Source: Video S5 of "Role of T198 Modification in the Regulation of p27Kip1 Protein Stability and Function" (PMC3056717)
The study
P27 is a cyclin-dependent kinase inhibitor that has also been studied in cell motility. The authors change its last amino acid, threonine 198, and test protein stability, proliferation and movement of cultured cells on the matrix protein fibronectin. Stathmin is a microtubule-destabilising protein.

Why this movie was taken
It is one of several time-lapse movies of U87MG human glioma cells carrying different p27 forms. Here the cells were co-transfected with EGFP-tagged p27 T198E (green; glutamic acid imitates phosphorylated threonine) and DsRed-tagged stathmin (red), then plated on fibronectin-coated glass-bottom dishes 24 h later. Single panel; the fluorescence appears overlaid on a grey transmitted-light image, in which cells without visible fluorescence are also seen. The methods give a 63x objective and one image every 2 min for 2 h, which fits the 61 frames. No clock or scale bar is visible in the two frames checked.

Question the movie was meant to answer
How do cells carrying both p27 T198E and stathmin behave and move on fibronectin over two hours, and where in the cell is the green signal?

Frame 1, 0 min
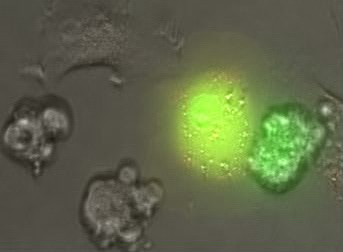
The glioma cell at the centre carries both proteins and has flattened onto the fibronectin, so it can be followed as a potentially motile cell. Normally, integrins grip the fibronectin while actin pushes the front outward and myosin pulls up the rear; microtubules help keep the cell polarised. Stathmin sequesters tubulin and promotes microtubule shrinkage. Other work reports that cytoplasmic p27 can bind stathmin and restrain it, whereas nuclear p27 inhibits cyclin-CDK complexes. T198E mimics phosphorylation at p27's last residue, so the experiment asks where this form resides and how cells move when stathmin is also abundant.

In the central cell, EGFP-p27 is strongest in a rounded region that is probably the nucleus, but it also fills the surrounding cytoplasm, among granules that are probably vesicles. Near-saturated signal and out-of-focus glow prevent a reliable nuclear-to-cytoplasmic ratio and hide the thin cell margin. Its neighbour is rounded, with grainy EGFP signal and little evident DsRed-stathmin; it may express mainly p27, or be unhealthy and partly autofluorescent. Two unlabelled cells are rounded with large blebs, suggesting poor attachment or death, while an unlabelled cell above is well spread with a smooth concave edge, showing that the substrate supports adhesion. One frame cannot show movement.

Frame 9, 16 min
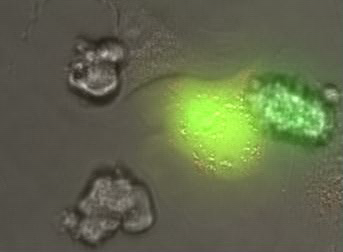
The central cell is shifting its polarity rather than travelling: its nucleus barely moves, while its thin margin is remodelled. A faint fan above the cell body narrows by about 10 min and has withdrawn by 14 min, leaving a tapered process with a concave edge. Meanwhile, faint curved margins appear on the opposite side. Probably actomyosin pulls in one lamella while actin polymerisation extends another. So part of what I called glow was probably lamella. EGFP-p27 stays in both nucleus and cytoplasm; the process looks relatively richer in DsRed-stathmin, though saturation makes that uncertain.

The rounded EGFP-positive neighbour elongates, pivots and meets that process, so it is mechanically active and loosely attached. The unlabelled rounded cells reshape their blebs within minutes, indicating active cortical contractility, whether in living or apoptotic cells; one moves onto or against the spread cell, which itself advances toward the central cell.

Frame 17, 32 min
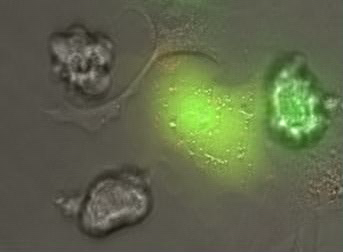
The central cell is still reshaping and spreading around a nearly stationary nucleus rather than travelling. The stathmin-rich tapered process persists as a thin stub until about 26 min and is no longer distinct at 30 min, as if its adhesion failed and contraction pulled it in. On the opposite side, a thin ruffled sheet becomes clear from 26 min and reaches beneath or beside the rounded blebbing cell. Actin polymerisation probably drives it, but its owner is uncertain: its concave edge joins the central cell close to the spread cell above. Faint EGFP glow appears near that upper cell from about 28 min, but it is strongest at the very edge of the field, so it more likely comes from an EGFP-positive cell just out of view than from the spread cell itself.

EGFP-p27 now marks the nucleus more clearly against persistent cytoplasmic signal, probably because the cytoplasm has thinned, although bleaching is possible; this need not mean nuclear import. The EGFP-positive neighbour slides along the central cell, then separates by 30 min, so their contact was transient. The lower unlabelled cell cycles through large lobes before becoming compact, showing reversible cortical contraction without spreading.

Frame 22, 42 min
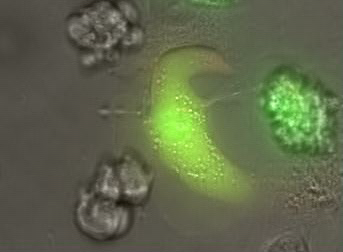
The central cell has withdrawn cytoplasm from both flanks and stretched into a crescent, with its two ends now its most extended parts. The flank facing the EGFP-positive neighbour pulls back faster after 36 min, leaving fine strands that look like retraction fibres: membrane still tethered to fibronectin, or perhaps to that neighbour. Probably actomyosin contraction is outpacing adhesion there, while the upper lobe and lower tail remain anchored.

On the opposite flank, the ruffled sheet collapses by 38 min into a bulb-tipped thread running to this cell, so the sheet probably belonged to the central cell. The nucleus shifts modestly toward that side, mostly after 38 min, consistent with the uneven pull rather than sustained migration.

EGFP-p27 remains brightest over the nucleus but fills the cytoplasm. The hooked upper tip looks relatively richer in DsRed-stathmin, although weaker EGFP there could produce the same tint. The lower unlabelled cell returns to large lobes, so its compact state was temporary.

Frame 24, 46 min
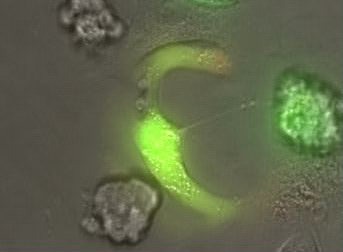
The central cell is contracting into a compact body while its upper lobe stays anchored, so the cytoplasm between them is drawn out into a narrow neck by 46 min. Probably myosin-driven tension is now shifting body and nucleus away from the EGFP-positive neighbour, faster than before. On the advancing flank, the bulb-tipped thread is gone by 44 min; small bleb-like beads remain beside the neck, possibly its remnants. This is displacement by retraction, with no clear new leading lamella.

On the trailing flank, one fibre stays taut as the body recedes. Its visible stretch runs to beads short of the neighbour, which has moved away, favouring attachment to fibronectin over attachment to that cell, although the neighbour and its glow could hide a further stretch.

EGFP-p27 brightens across the body and the nucleus becomes harder to distinguish, probably because contraction thickens the cell and crowds its granules, rather than because p27 relocates. The upper tip remains relatively DsRed-stathmin-rich and now shows granules, either transported there or newly in focus.

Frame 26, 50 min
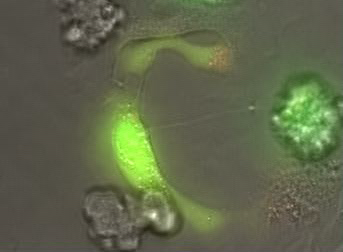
The central cell keeps moving its nucleus and body away from the EGFP-positive neighbour, while the upper lobe and lower tail lag behind as anchors. The cytoplasm-filled neck has thinned by 48 min to near-transparent strands that still seem to connect the two parts. The lobe itself spreads toward the advancing side, and by 50 min a delicate edge curves from it toward the body. Actin-driven extension may therefore now accompany contraction, although this edge could be membrane under tension.

The trailing fibre lengthens and fades as the body recedes, but its beaded end barely moves, strengthening the case for a fibronectin anchor.

EGFP-p27 remains bright over the nucleus and body yet also fills the distant lobe, firm evidence for a cytoplasmic pool; the strands are probably too thin to show much. The DsRed-stathmin-rich granules stay at the lobe's tip.

The lower blebbing cell pushes a lobe against the body at 48 min, then a large pinched bleb over or beside the tail. The transient bright patch on the body is probably refraction through that lobe, not p27 accumulation.

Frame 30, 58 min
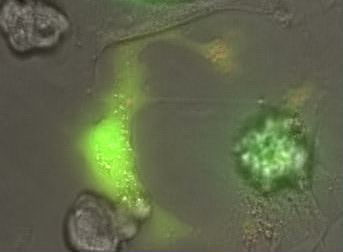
The central cell re-fills its neck between 50 and 52 min and then keeps moving toward its convex side. The returning EGFP-p27 confirms that body and lobe never separated; cytoplasm was probably squeezed through by contraction, with granules entering by 58 min. The delicate edge beside the neck persists and moves outward, favouring a thin, actin-driven lamella over membrane merely under tension. Meanwhile the lobe's distal arm thins toward its DsRed-stathmin-rich granules, and the lower tail shortens, so the old anchors are being drained or released.

The nucleus now bulges toward the advancing side, with granules lining the trailing margin. EGFP-p27 is brightest over the nucleus but still fills the cytoplasm. The bead on the trailing fibre stays nearly fixed.

The EGFP-positive neighbour slides past that bead toward the central cell and, between 54 and 58 min, uncovers a small patch beyond the bead. The patch contains EGFP-p27 and DsRed-stathmin and lies in line with the fibre, so it is probably a more distant foothold of the central cell. Granules below the neighbour, with fine margins, suggest another spread cell beneath. Near the lobe, a thin margin withdraws by 58 min into a cable, probably belonging to the upper spread cell, and the upper blebbing cell drifts away.

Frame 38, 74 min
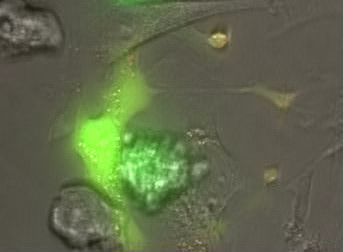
The central cell is now giving up its old anchors. It drains their cytoplasm into the neck and body while the nucleus creeps only slightly further toward the convex side. The lobe's distal arm holds until 68 min, then thins to a faint thread by 72 min, and its DsRed-stathmin-rich tip rounds into a bulb, as expected when adhesion and tension fail. The neck fills again with EGFP-p27, a stathmin-rich granule climbs it, perhaps by microtubule transport, and by 74 min a faint veil flanks the nucleus on the advancing side, possibly a new lamella.

The trailing fibre can now be followed through its bead into the triangular, stathmin-rich foot, which stands clear of the neighbour. The foot holds its corners while the lobe tip rounds up, so adhesion is failing at some anchors before others. A third small remnant also rounds up, though its owner is unclear.

The EGFP-positive neighbour travels quickly to the central cell's concave flank, touching it by 72–74 min. The granular spread cell beneath moves the same way and may be carrying it. EGFP-p27 remains nuclear and cytoplasmic.

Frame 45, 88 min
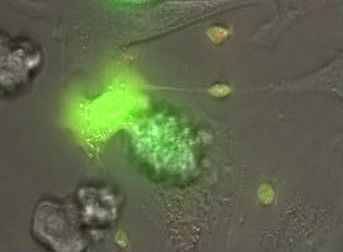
The central cell is losing its remaining anchors and contracting into a thicker body, which moves toward its old neck. The lower tail thins to a strand by 78-80 min, leaving a rounded remnant behind; the body's trailing corner then withdraws, leaving fine strands that are probably retraction fibres. EGFP-p27 brightens where cytoplasm gathers, hiding the nuclear outline. I see no clear broad lamella leading this, so myosin-driven retraction remains the best explanation.

The triangular foot detaches, becomes spindle-shaped and slides along its fibre toward the cell, fast until about 80 min and then slowly, as expected when tension relaxes. The old lobe tip stays put without a visible connection, and may be a shed fragment. Two patches of unclear owner join and round up by 88 min. These pieces contain EGFP-p27 and DsRed-stathmin, supporting a cytoplasmic p27 pool.

The EGFP-positive neighbour separates slightly, then elongates and regains contact near the old neck. A stathmin-rich granule stays nearby as the body shortens, weakening my transport suggestion.

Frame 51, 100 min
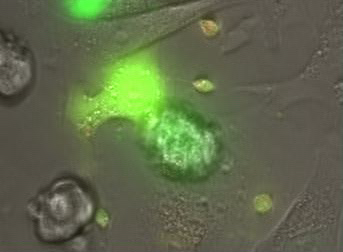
The central cell has reversed its direction: the nucleus and body move away from the formerly advancing convex side, toward the upper spread cell, mostly by 94 min, and gather into a rounded mass. The side left behind thins into a granule-filled arm with a DsRed-stathmin-rich tip, so a former front is now the tail. Probably adhesion there holds while myosin-driven contraction pulls cytoplasm out; the smooth concave edge between arm and neighbour suggests tension. The reversal argues against persistent polarity.

The neighbour stays in contact, and the junction narrows and stretches as the body moves. The old fibre fades after 92 min but is still traceable, and its spindle-shaped remnant drifts slowly toward the cell. The lower remnant shifts as the blebbing cell touches it, so it is loosely attached.

EGFP-p27 remains in the central body and thin arm. A bright rounded EGFP region moves into view just beyond the upper spread cell's edge. It is probably the nucleus of a separate cell, since the glow at the field edge has been brightening there, and its surrounding cytoplasm is much dimmer, so p27 distribution or expression may vary between cells.

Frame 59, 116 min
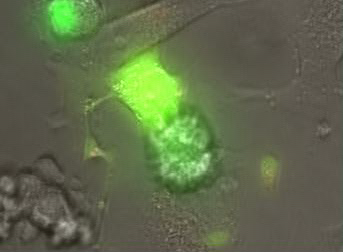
The central cell finishes draining the arm it left behind, while its nucleus creeps further away from that arm, by about 0.4 of its own width in 16 min. By 108-110 min the arm is a beaded, branched thread; its DsRed-stathmin-rich tip remains as a triangular foot with a further strand beyond it, so adhesion there probably still resists contraction. The body becomes angular with taut concave edges, suggesting cortical tension between remaining attachments rather than a new lamella driving travel. The EGFP-positive neighbour pivots and rounds but keeps contact.

The old fibre's remnant, still joined by a fine thread at 104 min, rounds up by 106 min and joins the body's edge between 110 and 112 min, probably pulled in by what is left of that tether. The remnant formed from two joined patches swings aside by 104 min, then springs back past its old place between 112 and 116 min and blurs, so it is loosely held and probably lifting off. The shed lobe tip meets the upper spread cell and by 102 min is a streak there that has lost more EGFP-p27 than DsRed-stathmin. Rupture could release soluble p27 and leave stathmin-containing vesicles; engulfment into an acidic compartment, where EGFP fades more readily than DsRed, is possible but would be fast.

The bright EGFP region beyond that spread cell comes further into view as the probable nucleus of a separate rounded cell, where p27 is clearly nuclear-enriched. In the central cell, EGFP saturation still hides the nuclear boundary.

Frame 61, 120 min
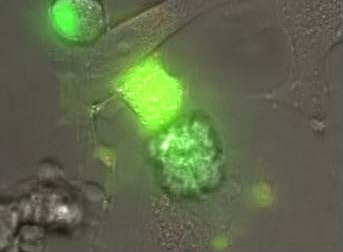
The central cell ends the movie under tension but almost stationary. Its body rounds slightly, and its border with the EGFP-positive neighbour becomes sharper as that cell shifts away without losing contact. The beaded arm thread stays taut, while its stathmin-rich foot loses its triangular corners and compacts, so some of its adhesions are probably failing; the strand beyond it still holds. The blebbing cell pushes a lobe against that strand's bead at 118 min and partly withdraws it, barely displacing the bead, which suggests firm attachment. The detached remnant on the other side falls back by 118 min toward where it came from, then slows, rounds and stays blurred, so it is probably swinging on a weak attachment or floating just above the fibronectin.

EGFP-p27 still fills nucleus and cytoplasm, though saturation prevents a ratio. Over two hours, this cell remodelled and retracted repeatedly, reversed once and sustained no clear front. Other work reports that T198 phosphorylation can regulate p27's binding to stathmin, which restrains it, and that high stathmin activity favours amoeboid-like movement (PMC6442415). Stathmin in excess of what T198E can bind might therefore contribute, but this one cell cannot show that.

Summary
A glioma cell normally moves when integrins grip fibronectin, actin extends the front and myosin retracts the rear; microtubules help maintain that polarity. The central cell, carrying p27 T198E and stathmin, remodelled constantly without keeping one front. Until about 32 min it changed its margins around a nearly stationary nucleus. It became a crescent by 42 min, then shifted toward its convex side until about 58 min while its lobe and tail lagged as anchors; by 74 min its nucleus was about 2.3 of its own widths from where it began. Between about 68 and 88 min those anchors thinned or failed, leaving rounded remnants containing both proteins. By 94–100 min it had reversed, draining its former front into a beaded thread, and it ended compact, taut and almost stationary, about one nuclear width from its start. Myosin-driven contraction against uneven adhesion probably explains most of this movement, although thin, possibly actin-driven sheets appeared at times. The EGFP-positive neighbour met the cell transiently early on, then kept almost continuous contact from 72–74 min. Unlabelled rounded cells blebbed while in view.

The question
The movie answers partly. The one clearly double-positive cell moves mainly by stretching and retracting, with one reversal and no sustained direction (42, 58, 88 and 120 min). EGFP-p27 T198E is both nuclear and cytoplasmic: it is brightest over the probable nucleus, but clearly fills the crescent's ends at 42 min and the neck and tail at 58 min. Saturation, out-of-focus glow and changing cell thickness prevent a nuclear-to-cytoplasmic ratio, most severely at 88 and 120 min. In the study's companion confocal movie (Video S6), a double-positive cell likewise has p27 in both places, brighter in the nucleus. In Video S3, without added stathmin, two T198E cells described as cytoplasmic stayed within about a quarter of their spread width for some 96 min, although one also became a crescent. The larger excursion here therefore fits stathmin overcoming a T198E block to movement, but so few cells, and p27 partly in the nucleus, cannot establish it.

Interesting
First, p27 looks strongly nuclear in a separate rounded cell with little visible DsRed-stathmin (120 min), unlike the central cell. Stathmin might retain p27 in cytoplasm, but T198E without added stathmin is also cytoplasmic in some cells (Video S3) and nuclear in others (Video S4), so ordinary variation between cells may suffice. Low confidence; test by unsaturated confocal imaging across stathmin doses and a p27 mutant that cannot bind stathmin.

Second, the cell seems to shed cytoplasm-containing remnants, while another slides along a fibre and rejoins the body by 112 min. Anchor failure and membrane tension could do both. One remnant loses EGFP faster than DsRed on meeting a spread cell (102 min), hinting at rupture or uptake. Confidence is moderate for detachment, low for mechanism; test with membrane, adhesion and acid-compartment markers, and myosin inhibition.

Third, the distal upper tip has a red-to-green ratio of about 1.0–1.25, against about 0.75 in the cell's other thin regions (46–58 min). Stathmin might favour local microtubule loss before retraction, but the tip is full of granules, and autofluorescent or DsRed-filled vesicles could give the same ratio. Low confidence; test with ratio imaging against a DsRed-only control, plus labelled microtubules.

